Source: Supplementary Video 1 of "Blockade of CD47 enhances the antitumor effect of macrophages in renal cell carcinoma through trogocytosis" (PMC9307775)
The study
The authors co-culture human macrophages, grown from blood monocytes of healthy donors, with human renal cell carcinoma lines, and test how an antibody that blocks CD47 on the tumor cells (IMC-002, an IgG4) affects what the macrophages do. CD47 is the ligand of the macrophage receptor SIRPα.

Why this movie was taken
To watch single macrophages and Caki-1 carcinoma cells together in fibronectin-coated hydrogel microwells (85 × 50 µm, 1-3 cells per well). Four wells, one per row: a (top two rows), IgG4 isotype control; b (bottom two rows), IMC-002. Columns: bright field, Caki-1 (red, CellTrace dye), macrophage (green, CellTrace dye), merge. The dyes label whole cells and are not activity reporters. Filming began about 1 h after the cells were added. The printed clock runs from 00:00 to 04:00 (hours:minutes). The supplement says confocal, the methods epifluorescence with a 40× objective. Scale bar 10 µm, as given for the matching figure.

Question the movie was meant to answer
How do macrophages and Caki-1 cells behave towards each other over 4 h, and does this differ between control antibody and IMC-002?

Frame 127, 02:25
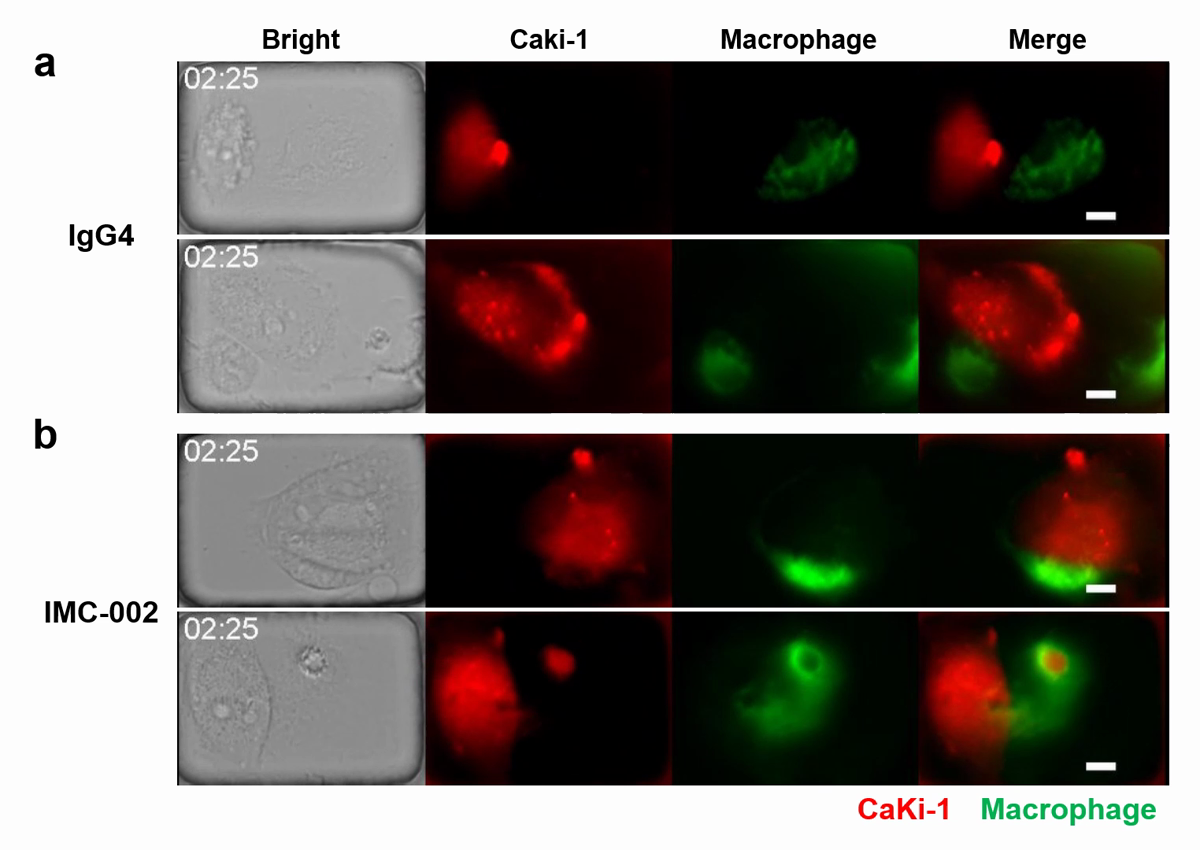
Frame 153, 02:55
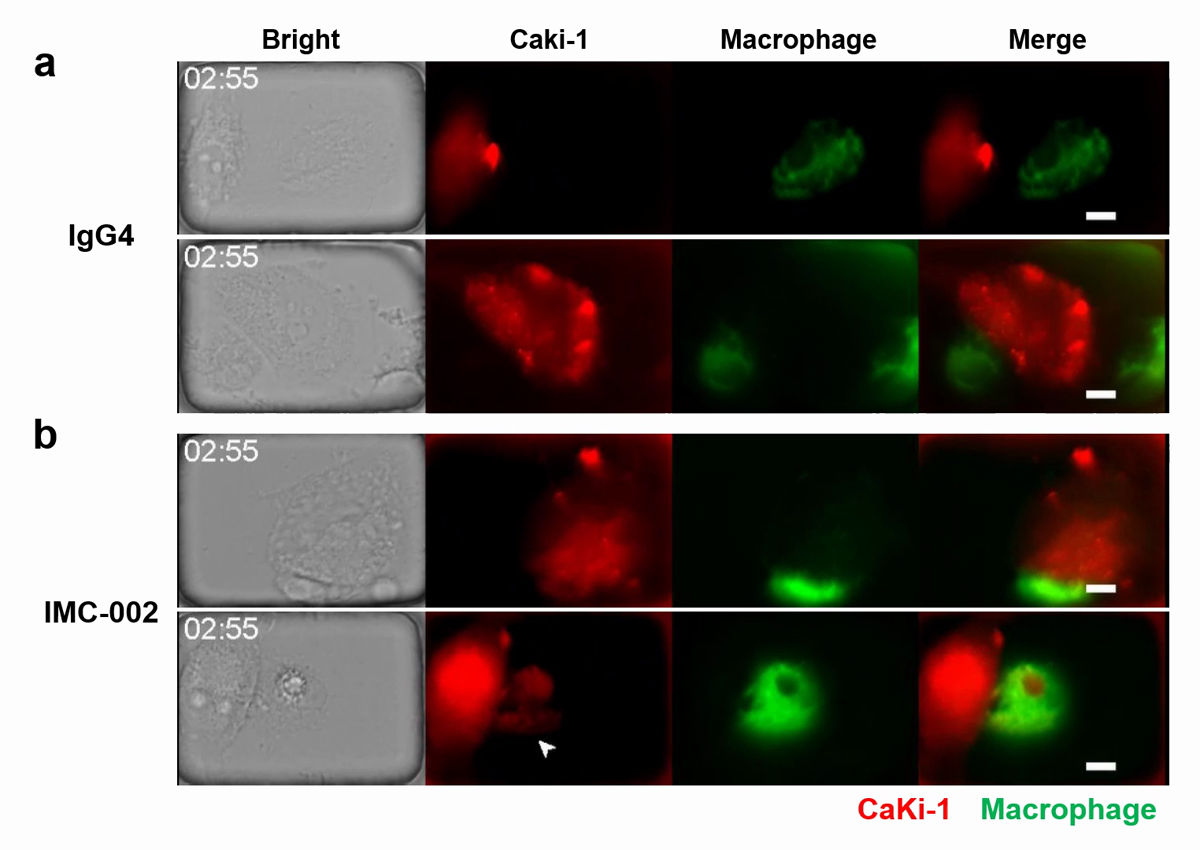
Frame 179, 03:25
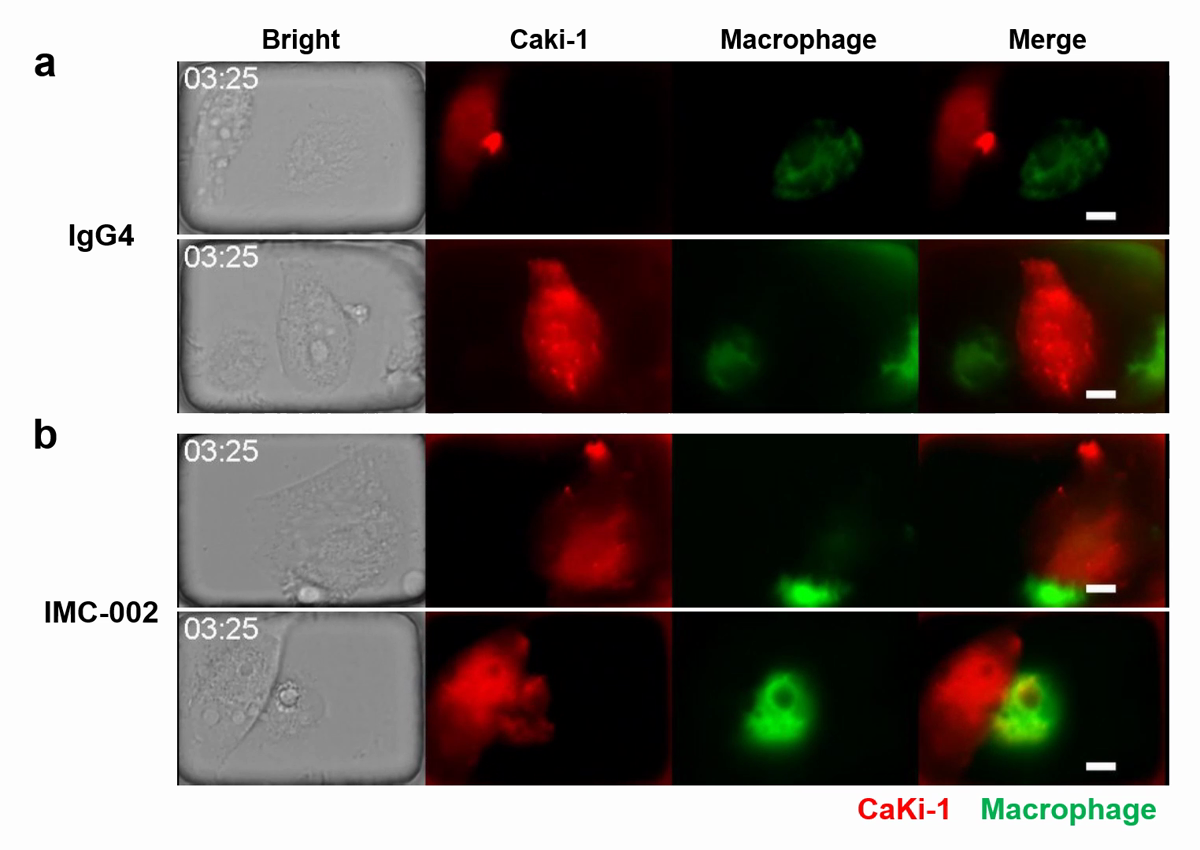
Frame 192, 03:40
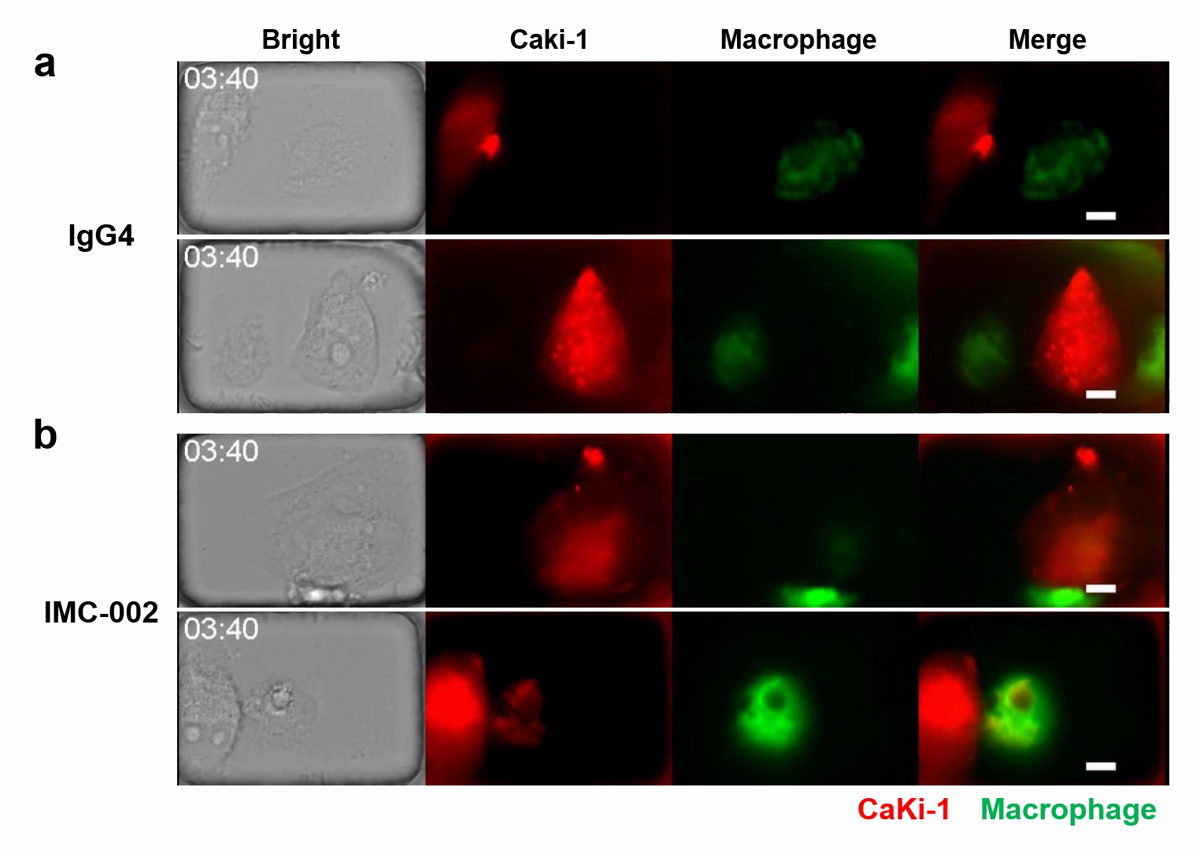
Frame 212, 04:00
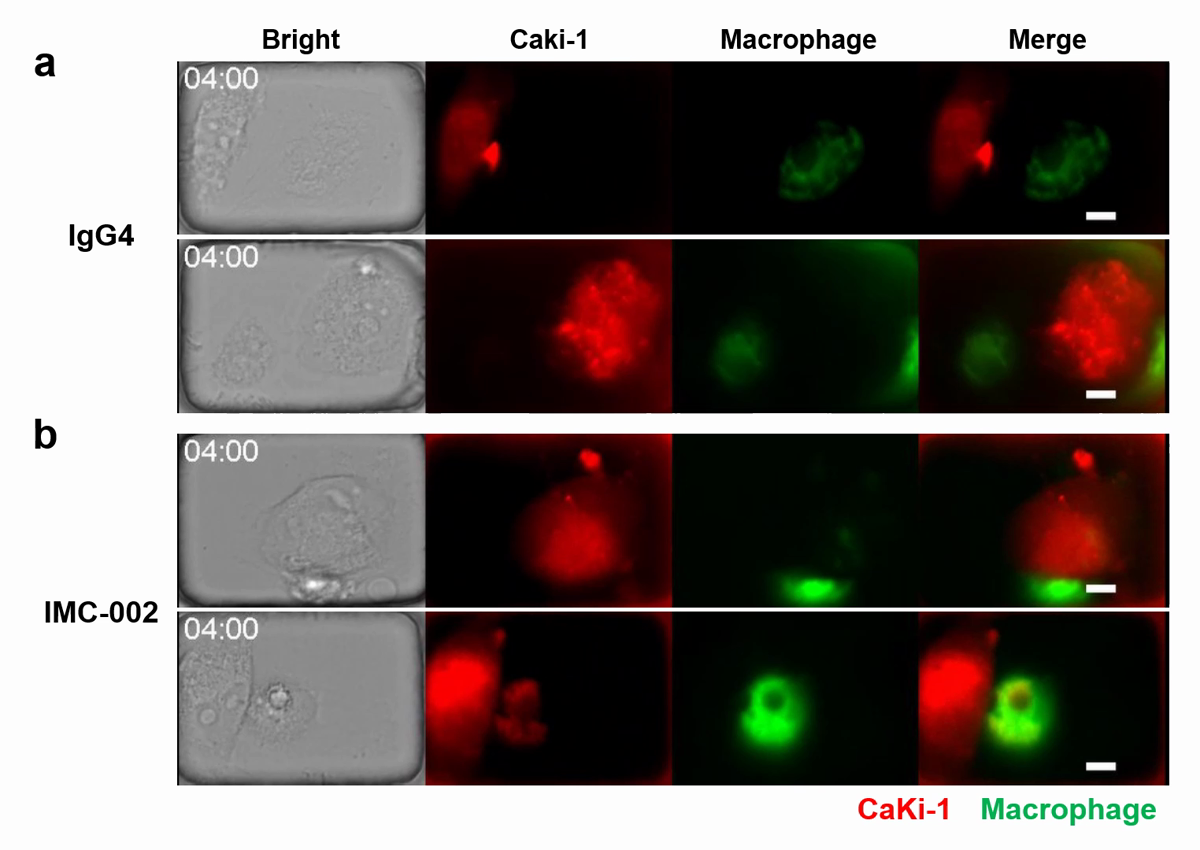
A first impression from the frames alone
Macrophage dye ends up over the tumor cell: possible reverse transfer or uptake of macrophage pieces by the tumor cell. Seen: as the macrophage's arm is lost and its body shrinks at the wall, a faint haze of macrophage dye lies over the tumor cell, becomes a discrete patch by about 03:25-03:40, and resolves into separate spots by 03:55-04:00, well apart from the bright clump. Inference: besides torn macrophage remnants under the tumor cell, the carcinoma cell could be stripping or ingesting macrophage membrane, the opposite direction to the one the assay was designed to see. The change from haze to spots is harder to explain by optical glow alone.

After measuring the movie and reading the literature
Macrophage remnant persists where a tumor cell spreads
In one of four filmed wells, faint macrophage dye stayed over a cancer cell and shrank to a few spots, most likely leftovers of the macrophage's own spread edge; the movie does not show the cancer cell eating or stealing it.

What could not be tested comes first: there is no depth information, no membrane or endosome label, and one event. The residue is seen in 1 of 4 wells. The other IMC-002 macrophage also withdrew but left its tumor cell at background, so nothing here is general, and no effect of the antibody can be claimed.

The first reader saw macrophage dye over a Caki-1 cell go from haze to patch to spots and wondered whether the tumor cell was stripping or eating the macrophage. The sequence is real, but its history points elsewhere.

The macrophage starts spread over the right half of the well. From about 01:40 the tumor cell spreads onto that area while the macrophage body is displaced to the bottom wall. The dye over the tumor cell is not a new arrival: it falls from 78 grey levels at 01:40 to 20 at 02:05 and 13 at 04:00, background 5, keeping the macrophage's old corner and side lobe. Neither bleed-through nor symmetric glow explains it.

At 03:20-03:30 the macrophage body turns granular and refractile. The haze collapses inwards: dye near the centre rises from 18.7k to 24.1k as dye further out falls from 52.8k to 39.6k. A thin sheet losing its hold would do this; that mechanism is inferred.

At 03:55-04:00 the upper spots lie at or beyond the tumor edge, within 6 px of old macrophage spikes in all five detections, against 6.4% of the field by chance. They look like anchored remnants, although the right-hand one is undetectable at 03:40-03:50 and a focus change may have revealed them.

Only the central spot remains a candidate for uptake. It fails to follow the tumor cell sideways (cell 18 px left, spot 3 px right), but drifts vertically with both the cell and the macrophage clump, and the spike test cannot assess it.

The paper scores tumor material in macrophages and prints this well hourly without remark. Macrophage membrane left at adhesion sites is known at nanometre scale; tumor cells carrying immune-cell material is published too. What is left as new is one larger-scale instance.

Conclusion: residual macrophage, about 75%; a still-attached process, about 12%; tumor uptake, about 10%. Two-dye overlap can come from one cell lying on another's leftovers. A z-stack with tumor endosome labelling would settle the central spot.

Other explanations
1. Reverse trogocytosis or ingestion by Caki-1: about 10% (central spot only). For: a spot stays within the tumor outline and partly tracks it in y; tumor uptake of immune material is published. Against: no transfer step seen, no rise in total dye, dye precedes the claimed event, no following in x, upper spots outside the cell, 1 of 4 wells.
2. A living macrophage process still joined to the body, over or under the tumor cell, contracting without tearing: about 12%. For: a bridge to the clump until about 03:40. Against: isolated spots at 03:55-04:00. It shades into the main explanation.
3. Bleed-through, autofluorescence or scattered light as the whole cause: under 3%. Against: saturated red gives almost no green, asymmetric glow, and the second IMC-002 tumor cell ends at background.
4. Focus change: a likely contributor (about 40%) to sharpening and sudden upper spots at 03:50-03:55; not a full account, since compaction was under way by 03:25-03:30. Not testable without z data.

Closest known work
Nearest opened: PMC6750930. Macrophages leave membrane torn off at adhesion sites when lamellipodia and filopodia retract. Same: remnants where the edge was anchored. Differs: ~30 nm particles by SEM, mouse cells, no tumor cell. Left as new: only one micrometre-scale instance, with a carcinoma cell spread over the vacated site.
PMC12121793 (opened): renal carcinoma cells carry CD45, CD14, CD16 and CD56, read as trogocytosis from immune cells; cites this source paper. Same tumor type and direction as the first reader's idea; differs: tissue staining, flow cytometry, T-cell co-culture; no live macrophage event in the passages read.
PMC10042539 (opened): human monocyte-derived macrophages pass mitochondria to cancer cells (0.84%), likely contact-dependent, with confocal images of transferred material; cites earlier work on macrophage cytoplasm transfer. Same direction; location inside the cell is unproven here.
PMC13253326 (opened, short passages): macrophage sampling of living cells, the forward direction.
PMC11473597 (search result only): migrasomes on retraction fibers; no marker here.
PMC11799389, PMC12575305 (search results only): reviews.

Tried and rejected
Bright-field texture tracking failed (correlation mostly below 0.4), not used. Red-texture matching recovers an imposed shift, but spot steps do not correlate with red steps (r 0.14 in y, 0.10 in x from 03:15); spot localisation is broad before 03:50, so this shows little. Footprint overlap is weak (footprint fills 75% of the window). The spike test supports the upper spots but is blind for the central and lower ones. The right-wall spot at 03:25 is too scattered to call fixed. The second IMC-002 well, tested as a replicate, did not show a residue. Wall registration is less reliable at 00:05-00:30.

